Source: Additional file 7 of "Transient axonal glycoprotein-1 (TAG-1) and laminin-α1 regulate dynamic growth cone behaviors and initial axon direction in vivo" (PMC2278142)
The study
The authors film the first axons to grow in the zebrafish midbrain, those of the nucleus of the medial longitudinal fascicle (nucMLF), in living embryos. They test what the cell adhesion molecule TAG-1 and the extracellular matrix protein laminin-α1 do in growth cone behaviour and axon outgrowth, comparing uninjected embryos, TAG-1 morpholino embryos and laminin-α1 mutants.

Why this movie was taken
It is one of the movies of the laminin-α1 mutant bashful (bal). The embryo carries Tg(pitx2c:gfp), which labels nucMLF neurons with GFP; bright signal in the greyscale image is GFP in cell bodies, axons and growth cones. Surrounding tissue is unlabelled. Single panel, ventral view, anterior left, ventral midline up; caudal, toward the hindbrain, is right. Widefield epifluorescence, 60× objective, yolk removed, 29°C. The excerpt begins at 18 hours post fertilization, one image per minute, played at ten frames per second; many file frames are repeats. No clock or scale bar is visible.

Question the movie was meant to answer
How do nucMLF axons and their growth cones behave over time, and what form do the axons take, in an embryo lacking normal laminin-α1?

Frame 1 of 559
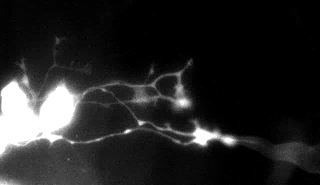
The nucMLF neurons, among the first in the zebrafish midbrain to grow axons, are pioneering a longitudinal tract that normally runs caudally into the hindbrain beside the ventral midline. At each axon tip, a growth cone explores with actin-based filopodia and lamellipodia; adhesion to a permissive surface lets traction and microtubule entry turn a probe into lasting axon. Laminin-α1, a basement membrane component, can support this through receptors such as integrins and also shape how growth cones read other cues. The bashful mutant asks what happens to steering, advance and axon form when that matrix is abnormal.

At 18 hours, outgrowth is already under way but spread over several routes. The GFP-filled somata sit rostrally, too bright to separate individual cells. Laterally, axons run caudally and converge on thick, bright swellings, probably growth cones in contact, while a thin process crosses to them from the more medial route. There, neurites fork and form loop-like outlines, which could be true branches or separate axons touching or overlapping. Faint, forked processes also leave the somata toward the midline. The neurons can therefore extend axons caudally here, but one frame cannot show which processes will persist, or that laminin loss caused the branching. The dim caudal band is out of focus and cannot be identified.

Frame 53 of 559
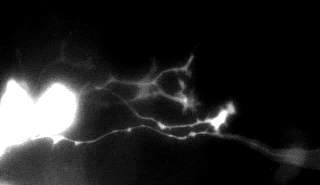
The lateral growth cone is giving up its caudal lead and turning toward the midline, within about 17 minutes. Its foremost swelling, which lay along the caudal process, first draws back into the body; short protrusions then appear on the medial and caudal sides, and one on the caudomedial side lengthens and thickens as the body moves into it. This fits actin probing followed by adhesion and a shift of cytoplasm into the favoured protrusion, though laminin's part cannot be read from one mutant.

As the cone swings away, it proves to tip the axon that crosses over from the medial route. The other, outer axon runs past it into the dim caudal band, so my reading of growth cones in contact now looks less likely, and the band probably includes leading axons out of focus.

On the medial route, the link closing the loop thins and breaks, leaving a fragment, while both branches persist with little net advance. The processes toward the midline near the somata dim as focus shifts in the first few minutes but keep their forked shape, so they have not withdrawn.

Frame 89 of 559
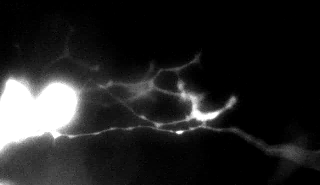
The lateral branch of the medial route grows toward the neighbouring axon and meets it just behind its turning growth cone. A faint thread spans the gap first, while a short spike projects from the axon shaft; contact follows, and the bridge thickens as GFP-filled cytoplasm moves in. This fits filopodial capture, adhesion and then engorgement, with the axon surface probably serving as a substrate. The bright junction need not mean fusion, since overlapping processes would look the same.

Meanwhile the turning cone gains almost no ground: its tip narrows while its bulk slides back to the junction, perhaps pulled by the new adhesion. The outer axon straightens, suggesting greater tension, and stays tethered to the cone.

The loop's broken link reconnects, so that break was temporary, and the midline-directed processes near the somata become clearer again, so they had not simply withdrawn. Growth here builds cross-connections rather than caudal length, though laminin's role remains unproven without controls.

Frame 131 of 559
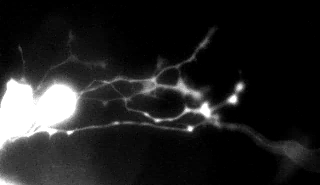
The growth cones keep making contacts but do not hold them, and their growth still turns toward the midline. The bridge between the medial branch and the turning cone pulls apart, re-forms as a thin thread and then largely separates again, so my reading of it as engorging into a firm link was premature. Adhesion here probably loses repeatedly to tension or retraction.

The turning cone splits its cytoplasm into swellings. Its tip spreads short filopodia, compacts, then sends a narrow spike toward the midline, ending as bright beads on a thin shaft. Its bulk stays behind beside the outer axon. Thin tethers to that axon break and re-form at different points, until the axon bends medially to meet the swelling, as though zippered or pulled in.

The medial branch's leading tip narrows and extends steadily toward the midline, while the dim caudal swelling hardly moves. The fine fibres now sharp near the somata probably reflect refocusing, so they cannot be counted as new growth.

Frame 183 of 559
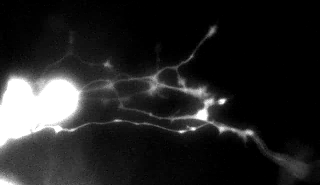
The turning growth cone abandons its midline-directed probe. The two beads on the spike merge into one smooth bulb on a thinning shaft, and the bulb is then reeled back, slowly at first and faster at the end, until only a small remnant lies beside the cone. The lack of visible filopodia suggests a retraction bulb, with lost adhesion and actomyosin contraction probably pulling its cytoplasm home. The cone's bulk stays anchored, touching the medial branch again as a short protrusion reaches toward it.

A new process appears on the cone's other side as the probe shrinks. The cone's lateral lobe first runs straight into a foot on the outer axon; the foot then spreads laterally with short filopodia, shrinks back, and swellings extend caudally along the axon. That early continuity suggests the turning neuron is moving its leading end onto the outer axon, though where the processes overlap a separate follower growth cone remains possible.

The midline-directed medial branch gains no net ground as its shaft thins and its tip compacts, so its earlier advance was not sustained. The blurred caudal swelling shifts laterally, possibly a leading growth cone veering.

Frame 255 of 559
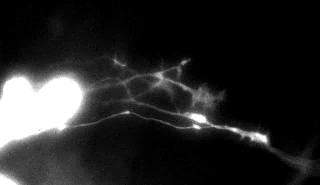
The system shifts from midline-directed probing back to caudal growth along the outer axon. The turning cone takes up its remnant and throws out a brief burst of filopodia toward the medial branch, which shrinks to one short contact, then to almost nothing as its bulk becomes spindle-shaped along the axon. Downstream, the side process swings laterally, opens into a filopodial fan, then realigns with the axon and advances steadily, while the strand joining it to the bulk thickens. The turning neuron has probably moved its leading growth cone onto the outer axon, perhaps because axonal adhesion outcompetes the surrounding matrix; overlap still allows a separate follower.

The medial route's midline-directed tip retracts substantially and its loop link appears to detach, whereas the neighbouring lateral branch spreads into a broad, lamellipodial fan with little net advance, probably protruding without firm traction. Near the somata, the forked axon loses its midline arm over about eight minutes while its caudal arm stays sharp, so this is withdrawal rather than defocus. The far caudal swelling looks more clearly forked, but its lateral arm was there from the start, so it need not be a cone branching. Growth and pruning thus coexist, though laminin's role still needs controls.

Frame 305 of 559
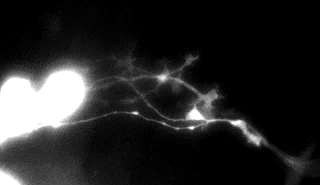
The lateral branch of the medial route recaptures the stalled bulk of the turning cone. Faint threads reach between them first; then the spindle-shaped bulk is drawn fairly quickly into a triangle with its apex on a thin tether, while the branch's broad fan compacts and its shaft bends toward the contact. This fits adhesion followed by actomyosin tension, probably acting from both sides, and neither gains caudal ground.

The turning neuron's shaft loses its kink and pulls into a smooth curve continuous with the medial route, lying closer to the outer axon farther on, as expected if the same tension runs along it.

Downstream, the tracking cone spreads short filopodia, then swings laterally and elongates, opening a gap beside the outer axon. Its earlier steady advance has stalled, so axonal adhesion guides it only loosely. The midline-directed tip takes up the detached loop link and forks, with a small gain. Near the somata, the surviving arm of the forked axon splits its small growth cone, reaches the medial route, and turns a new protrusion toward the midline. Laminin's role still needs controls.

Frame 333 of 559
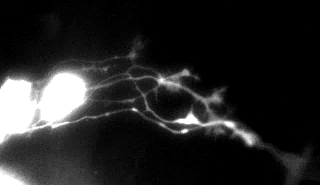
The medial route's lateral branch grows past the turning cone and reaches the outer axon. Its fan divides: one arm keeps probing caudally with changing filopodia, while the other, at first a hazy veil, sharpens into a slender process meeting the axon just caudal to the stalled bulk. Faint protrusions beyond suggest it may be crossing, though overlap leaves adhesion unproven. This probably reflects consolidation, as lamellipodia withdraw around a stabilising core.

The tether to the turning cone thins, and late in the interval the triangular bulk spreads rostrally along its shaft. That shaft kinks again, so its smooth curve was temporary; tension may have relaxed, or a side contact may be pulling on it.

The tracking cone closes its gap with the axon and redistributes into two swellings, then a smoother spindle, but its tip slips back rostrally. The midline-directed tip swings caudally and draws closer to its parent shaft. The axon near the somata, whose tip can be followed through an early focus shift, keeps extending its forked growth cone toward the midline. A second fine process behind it only became visible with that shift, so it cannot be counted as new growth.

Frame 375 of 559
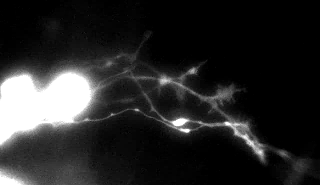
The lateral branch of the medial route turns caudally where it meets the outer axon and begins to fasciculate with it. Its contacting arm opens a soft, lamellipodial veil on the axon's medial side; the veil then narrows and lengthens into a process beside the tracking cone, while the arm behind becomes thin and straight. The faint protrusions lateral to the axon mostly withdraw, so crossing, which I suggested earlier, now looks less likely. Axonal adhesion probably captures the arm and redirects its growth, though overlap hides whose cytoplasm fills the new strands.

The turning cone loses its tether early, and its triangle collapses into a compact oval, consistent with released tension and no visible protrusive activity. Its shaft straightens and lies against the outer axon just rostral to this bulk, perhaps zippering.

The tracking cone now advances modestly, stretching into a tapered tip. The branch's other arm keeps fanning without clear gain, so the neuron sustains two competing endings. A focus shift late on makes the dimmer rostral fibres unreliable.

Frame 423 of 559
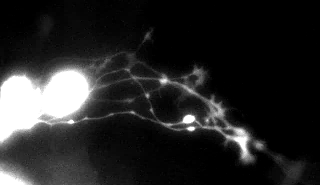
The lateral branch of the medial route pulls back one of its two endings while its contact with the outer axon persists. Its free caudal arm briefly lengthens, then shortens and swings medially, and finally folds into the fork, leaving a compact, spiky growth cone that sends fine protrusions toward the axon and the stalled bulk. Withdrawal of one arm fits adhesion stabilising the other, with cytoplasm probably redistributed between them, though the spiky cone could still make a new ending.

That contact has not brought caudal advance. The tracking cone stretches a little farther, then loses its gain: its tip pulls back, cytoplasm gathers in a dense body, and a blunt foot with short protrusions turns laterally. Behind it, the strands separate and their fork shifts rostrally, suggesting unzippering under tension. My reading of progressive fasciculation was therefore too strong.

The turning cone's bulk rounds up further without protruding, while the midline-directed tip opens into a hooked lamellipodium with little net gain. The blurred caudal swelling persists. Exploration thus remains vigorous without sustained extension, though this mutant alone cannot assign that to laminin loss.

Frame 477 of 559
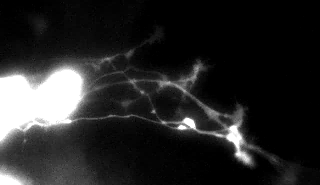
The lateral branch of the medial route now moves caudally and joins the tracking cone. Its compact cone spreads into a perforated lamellipodium, then resolves into a strand reaching the tracking cone's bright body and a separate fan probing medially. A web remains behind in the fork, probably cytoplasm not yet drawn into a consolidated shaft.

The tracking cone gathers its two bright masses into one compact node, while its lateral foot narrows into a neck ending in a bulb, with only slight gain. Behind it, the strands come together again, so their unzippering was reversible; in cultured mouse olfactory axons, such zippering reflects a balance of axon-axon adhesion and tension (PMC5478281). Tension may help align them here: the outer axon straightens farther rostrally, and the turning cone's bulk loses its roundness, stretches and settles against that axon, perhaps re-adhering.

The midline-directed tip narrows from a hook into a slender fan with little advance. The pathways are thus converging, though overlap leaves true fusion unproven and laminin's role untested here.

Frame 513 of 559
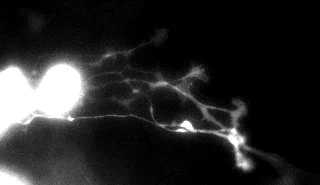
The lateral branch of the medial route consolidates its contacts rather than extending. The web in its fork clears into two thin, distinct strands, one to the tracking cone and one to the medial fan, which supports my guess that the web held cytoplasm not yet drawn into shafts. The fan narrows into a hook but stays linked to the tracking cone, so the strands enclose a loop. Separate endings and overlapping axons remain hard to tell apart.

The tracking cone's lateral bulb sprouts short protrusions, opens into a perforated foot, then compacts again with little gain, probably because actin protrusion lacks lasting traction. Nearer the somata, the medial route's other tip broadens into a spiky fan without advancing, and the turning neuron's own shaft, where it crosses from the medial route to the outer axon, bows, suggesting slack or a changed pull.

A fine lateral process from the proximal axon lengthens, then disappears while that axon stays sharp, favouring withdrawal over defocus. Pruning thus continues even near the somata; laminin's part still needs controls.

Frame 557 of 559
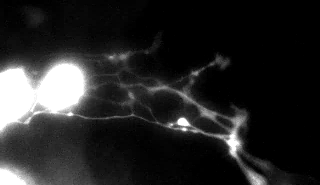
The tracking cone finally turns its lateral probing into net growth, but off the outer axon's line. Its foot draws in briefly, then pushes out as a bulb on a thin neck, at least as far laterally as caudally; the neck thickens, and the foot elongates to the edge of the view while the bright node stretches behind it. This fits firmer adhesion with cytoplasm and probably microtubules following, so the lateral foot was more than failed probing. Yet it reaches no farther caudally than the tracking cone had some 100 minutes earlier, so the gain is mostly a change of route.

The medial route's other tip also extends, its fan narrowing to a beaded shaft with a spiky end nearer the midline. The lateral branch's fork slides caudally and its web refills, so that clearing was temporary, while its two strands draw together, probably zippering. The most midline tip only bends.

The turning cone's bulk rounds up, then flattens again on its strand, with a bead on a parallel one; both strands run on to the tracking cone's node, favouring adjacent axons over fusion. These neurons can thus extend, but along divergent, branched-looking, repeatedly pruned routes; assigning that to laminin-α1 loss needs the control embryos.

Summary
NucMLF growth cones probe with actin-based protrusions. Where adhesion holds, cytoplasm and probably microtubules follow; where it fails, the probe is withdrawn. Filming begins at 18 hpf; each one-minute image fills three file frames, so the excerpt covers about 3.1 hours.

At frame 1, axons already run caudally along lateral and medial routes. By frame 53 the lateral growth cone turns toward the midline, and its spike ends in beads by frame 131, then is reeled back by 183. As the spike shrinks, the cone's lateral side extends a foot onto the outer axon, which becomes a tracking cone (133–255). The medial route's midline-directed tip extends by 131 and has retracted by 255; a forked axon near the somata also loses its midline arm (205–225), then regrows toward the midline from its other arm (295–333). The tracking cone is most caudal at about frame 255, then stalls, slips back and swings laterally (305–423). The medial route's lateral branch reaches the outer axon by 333 and the tracking cone by 477, with contacts repeatedly breaking and re-forming. The turning cone's bulk stops protruding and rounds up (375–423). Between 513 and 557 the tracking cone elongates caudolaterally to the edge of the view, and the medial tip re-extends.

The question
The movie answers this largely for one embryo. In this bashful mutant, nucMLF growth cones remain highly motile: they spread, split, turn toward the midline, retract and re-form contacts, yet in three hours the tracking cone makes no lasting caudal gain beyond its position at 255, and its late growth veers laterally. The axons take divergent, branched-looking courses with cross-links instead of one tight bundle (1, 305, 557). Outgrowth itself is not abolished. In the study's two movies of uninjected embryos, axons just caudal to the somata stay in a band four to five times narrower, assuming equal magnification. Lateral probes and small loops occur there too, so those alone are not mutant signs; the lasting spread is. One of the other bashful embryos has axons that reconverge on a narrow tract, so the defect varies. Branched caudal motor axons are also reported in bashful (PMC5785718). True branching is only partly resolved, because overlap, bright somata and focus shifts hide ownership, and a few embryos cannot prove that laminin-α1 loss acts directly on these growth cones.

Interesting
1. Axon strands join and separate reversibly (375, 423, 477, 557). In cultured mouse olfactory axons, zippering is set by adhesion against tension (PMC5478281), and the same may hold here. I am fairly confident of the movement, less of the cause. Mosaic two-colour labelling, laser cutting of one axon and TAG-1 knockdown in the mutant would test it.

2. The turning neuron seems to switch leading ends: its midline spike is withdrawn while a foot from the same cone becomes the tracking cone (133–255), and the old bulk remains as a compact, non-protrusive bead on the shaft (423, 557). The bead could instead be a stalled cone or early degeneration if the tracking cone belongs to another neuron. I am confident of the timing, moderately of the ownership. Single-neuron labelling with microtubule and cell-death reporters would distinguish these.

3. The medial route's lateral branch keeps remaking competing endings, withdrawing one arm at 423 and showing separate contacts by 477. This could mean delayed branch selection, perhaps through weak traction. Confidence is moderate, because overlap could mimic branching. Single-cell labelling with EB3 and adhesion reporters, in mutants and siblings, could test it.

